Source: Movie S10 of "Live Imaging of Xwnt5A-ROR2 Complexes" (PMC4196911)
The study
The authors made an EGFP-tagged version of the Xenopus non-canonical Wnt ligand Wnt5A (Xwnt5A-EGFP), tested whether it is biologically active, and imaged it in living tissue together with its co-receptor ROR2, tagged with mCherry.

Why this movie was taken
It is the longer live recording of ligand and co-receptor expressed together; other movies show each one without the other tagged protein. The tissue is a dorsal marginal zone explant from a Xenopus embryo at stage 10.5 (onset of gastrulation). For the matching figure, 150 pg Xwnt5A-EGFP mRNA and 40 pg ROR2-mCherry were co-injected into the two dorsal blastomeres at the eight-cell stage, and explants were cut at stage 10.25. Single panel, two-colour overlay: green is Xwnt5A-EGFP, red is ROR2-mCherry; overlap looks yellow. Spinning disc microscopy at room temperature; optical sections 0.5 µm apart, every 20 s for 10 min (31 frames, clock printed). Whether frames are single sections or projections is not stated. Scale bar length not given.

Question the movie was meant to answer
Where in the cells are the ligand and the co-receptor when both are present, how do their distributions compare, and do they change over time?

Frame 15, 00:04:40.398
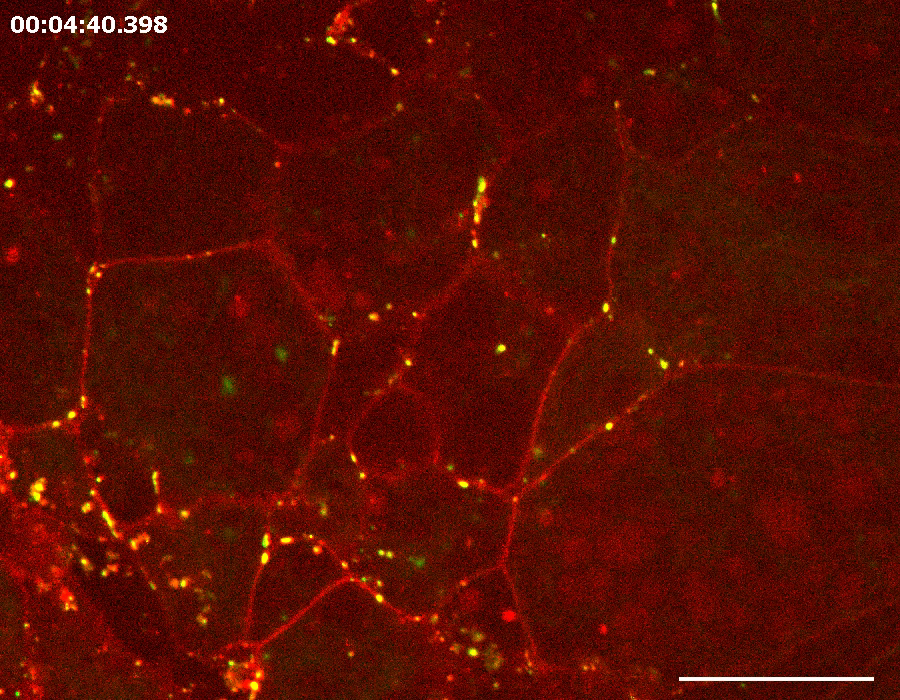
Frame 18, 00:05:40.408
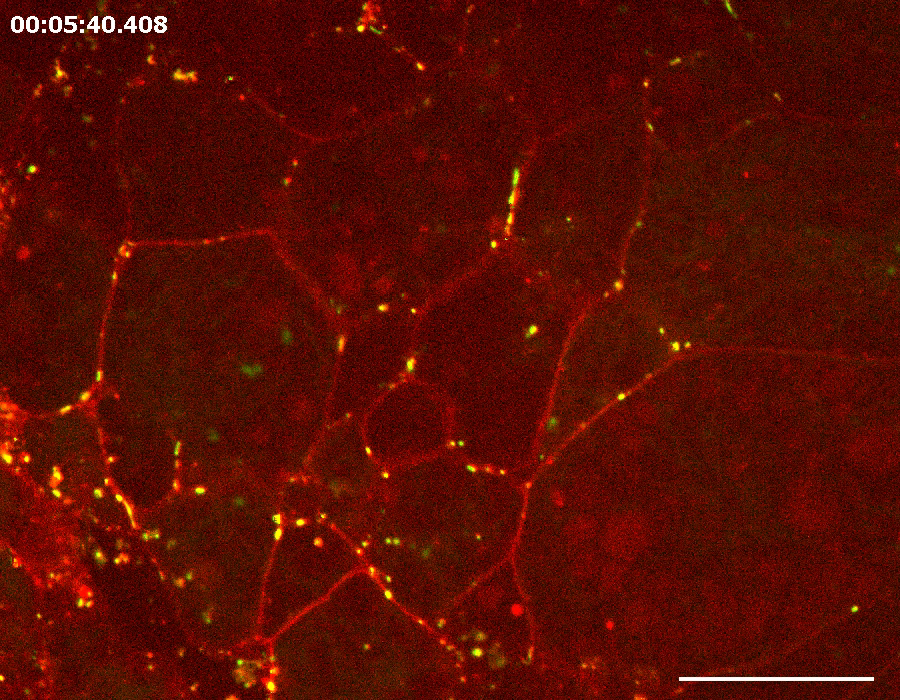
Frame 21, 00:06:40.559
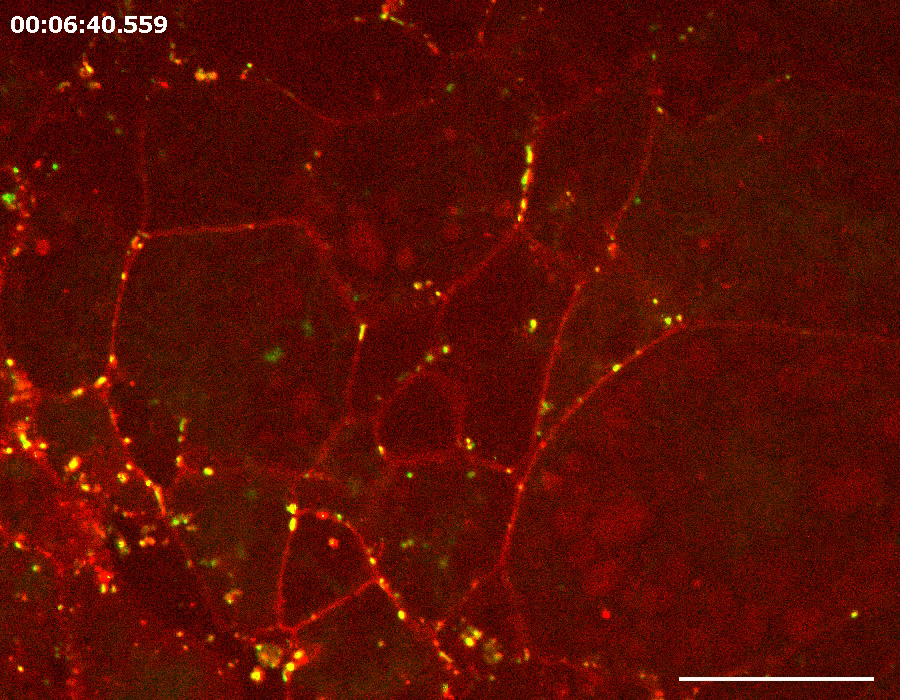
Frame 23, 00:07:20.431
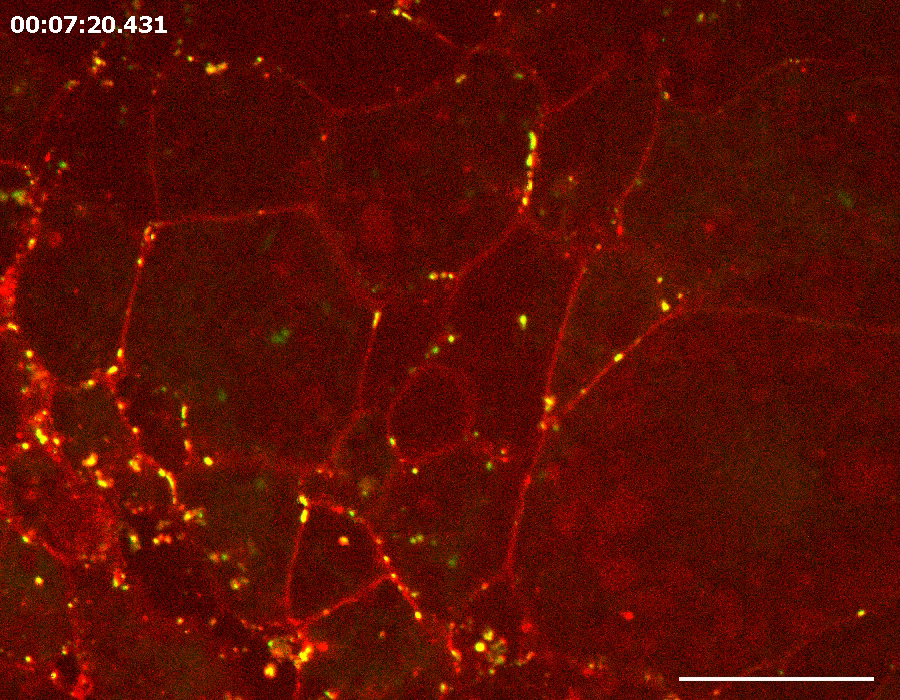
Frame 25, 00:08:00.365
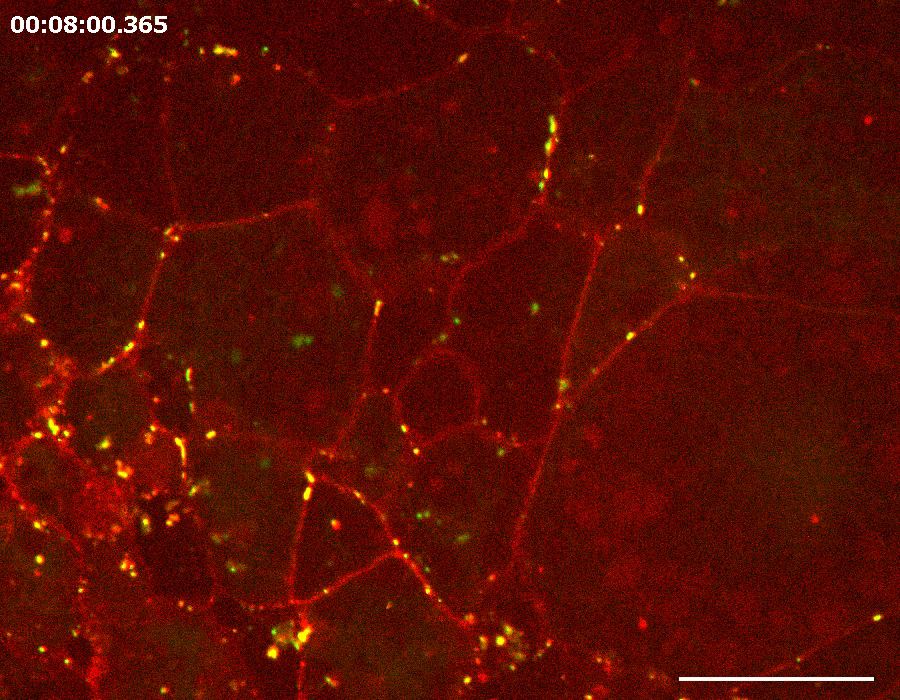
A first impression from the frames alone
A body carrying ligand and receptor moves in from a contact, then keeps ROR2 while its Xwnt5A signal disappears. Seen: a mixed round body appears just inside the contact at 4:40 (frame 15), moves deeper, shows ligand and ROR2 partly side by side at 8:00, and loses almost all ligand signal by 9:00 while ROR2 stays level. A ROR2-bright, ligand-poor body is present again at 10:00. Known: EGFP is dimmed by acid much more than mCherry. Inference: this may be one complete sequence of joint uptake followed by acidification, ligand breakdown or sorting, within about 4 min. If so, the many ROR2-only bodies in this tissue may be older mixed bodies rather than newly made receptor, and ligand-receptor overlap inside cells would be underestimated. The gap while the body was out of section means its identity at 10:00 is probable, not certain.

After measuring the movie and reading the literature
A receptor body's attached Wnt signal fades away
In one body in one frog gastrula cell, the signal of the ligand Wnt5A faded over about two minutes while the signal of its receptor ROR2 stayed bright, but one optical plane cannot say whether the ligand was dimmed, sorted away or moved out of focus.

The tests that would settle this cannot be run: z-planes, a pH-resistant tag, acid block and endosome markers. The proposed start, uptake from the contact, came out unsupported, and a spot on a contact-like line fades in the same way.

What is seen, in 1 of 1 body examined, is a loss of ligand signal. In frames 15-23 the body carries ROR2 and a Wnt5A cap (green 57, SD 12). From frame 23 green falls 76 to 14 by frame 28, and is 7 at frame 31, while red goes 115, 107, 89; the half-time is about 46 s. Red is partly clipped before frame 31, so 'level' is partly a display effect, but at frame 31 it is unclipped and the ratio is 0.08. Nearby ligand spots do not dim.

The arrival is not seen. The body is absent at frame 14 and bright beside the contact at frame 15, while both nearest contact spots remain. Another depth fits as well.

The cause is untested. For real loss inside the body: the fall is smooth and green is still low at frame 31. Against it: the ligand sits in a shifting off-centre cap; green dipped at frames 17 and 21 and recovered; as the cap fades it broadens, so integrated green falls only 2-fold while its peak falls 5-fold; and the body leaves the plane at frames 29-30. At frames 25 and 28 the cap reaches the body's edge, so separation is possible. I put real loss at 35%, geometry 33%, separation 26%, mistaken identity 6%.

A sustained fall of at least 3-fold with red held occurs in 2 of 61 mixed tracks: this body and the contact-line spot, whose green falls 54 to 15 while red falls 85 to 69 as it leaves focus, with the mirror change on entry. It occurs in 0 of 19 in S5 and 0 of 10 in S6, which are short. One S5 body changes colour and recovers. On the other side, fading mixed spots usually do not turn redder. ROR2-only spots are scarcer without ligand (0.5 against 7.0 per frame, one differently scaled movie each).

The source paper says clusters are stable and occasionally appear in the cytoplasm; Figs 3, 4, 5 and S2 show no such sequence. The nearest opened paper, PMC6821757, shows ROR2 leaving the membrane with caveolin. What is left as new is one fading ligand signal, cause unknown.

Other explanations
1. Geometry: the ligand cap turns to the far side or leaves the section while the larger, clipped ROR2 body stays visible. About 33%. For: shifting cap, reversible dips at frames 17 and 21, broadening, depth change at frames 29-30, the contact-line spot, and one mixed body in S5 whose ratio ranged 0.44-1.13 and recovered. Against: smooth fall over six frames, still low at frame 31 with red sigma 3.4 px; fading mixed spots do not usually turn redder (median ratio change 1.26, 16% below 0.4, n = 38).

2. Sorting or separation: the ligand cap pinches off, or a ligand carrier only touching the ROR2 body leaves. About 26%. For: at frames 25 and 28 green sits at or over the edge of red. Against: no separated green spot of matching brightness nearby in frames 29-31, though it could be at another depth.

3. Different body at frame 31: about 6% as the whole explanation. It cannot explain the fall to 14 by frame 28 but could remove the last point. ROR2-only bodies are common here (26 of 95 tracks).

4. Bleaching, splicing or display scaling as the whole cause: rejected.

Separate claim, joint uptake from the contact: at most about 20%; 0 detachments seen in the 1 event.

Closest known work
NEAREST: PMC6821757 (opened, passages read), same lab and system. ROR2/Wnt5a clusters are taken up with caveolin, and ROR2 and caveolin1 tracks leave the membrane together. Left as new here: only the fading of the ligand in one body that keeps ROR2, cause untested.
PMC4196911 (source, opened, passages read): same movie; mixed clusters occasionally in the cytoplasm.
PMC10764289 (opened, passages read): zebrafish Wnt5b-GFP/Ror2-mCherry handed over on cytonemes within 4 min, taken up by dynamin; Ror2 overlaps Rab5. No later ligand loss in the passages read.
PMC5719454 (opened, passages read): Xenopus Wnt8 and heparan sulfate in endosomes; no mixed body losing its ligand in the passages read.
PMC7324525 (opened, passages read): eGFP-Wnt-3a and Frizzled; internalization addressed only for binding assays.
PMC11864615 (abstract only): pH-sensitive GFP reporters for delivery to lysosomes; the principle is known.
PMC8139832 (abstract only): Wnt8 on Xenopus cell surfaces falls exponentially after photoconversion; not an intracellular body.

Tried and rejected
- First blind loss/gain scan (1 loss, 3 gains) missed the known body, so it is not used as a null. The second recovers it: 4 losses, 1 gain among 95 tracks; two of the losses are tracking errors or erratic (535,92, shown; 19,164, which is also the gain). The third restricts to mixed tracks: 2 of 61.
- The 95 includes 26 ROR2-only tracks that could not lose ligand, so it is the wrong denominator; 61 is used instead.
- Three-frame ratio comparison: body 0.25; of 20 other tracks the lowest are 0.30 (contact-line spot), 0.34 (track switch), 0.54 and 0.58.
- Ring-brightness score for contact against interior scored the contact-line spot as interior, so it is dropped.
- Track f12-30 (384,466) is a dim body lost from plane, then linked to nothing.
- S6 fixed-position follow-ups jumped between objects, not used.
- Scale bar length was not found, so no micrometre sizes. Channel shift (about 0.8 px) was removed.

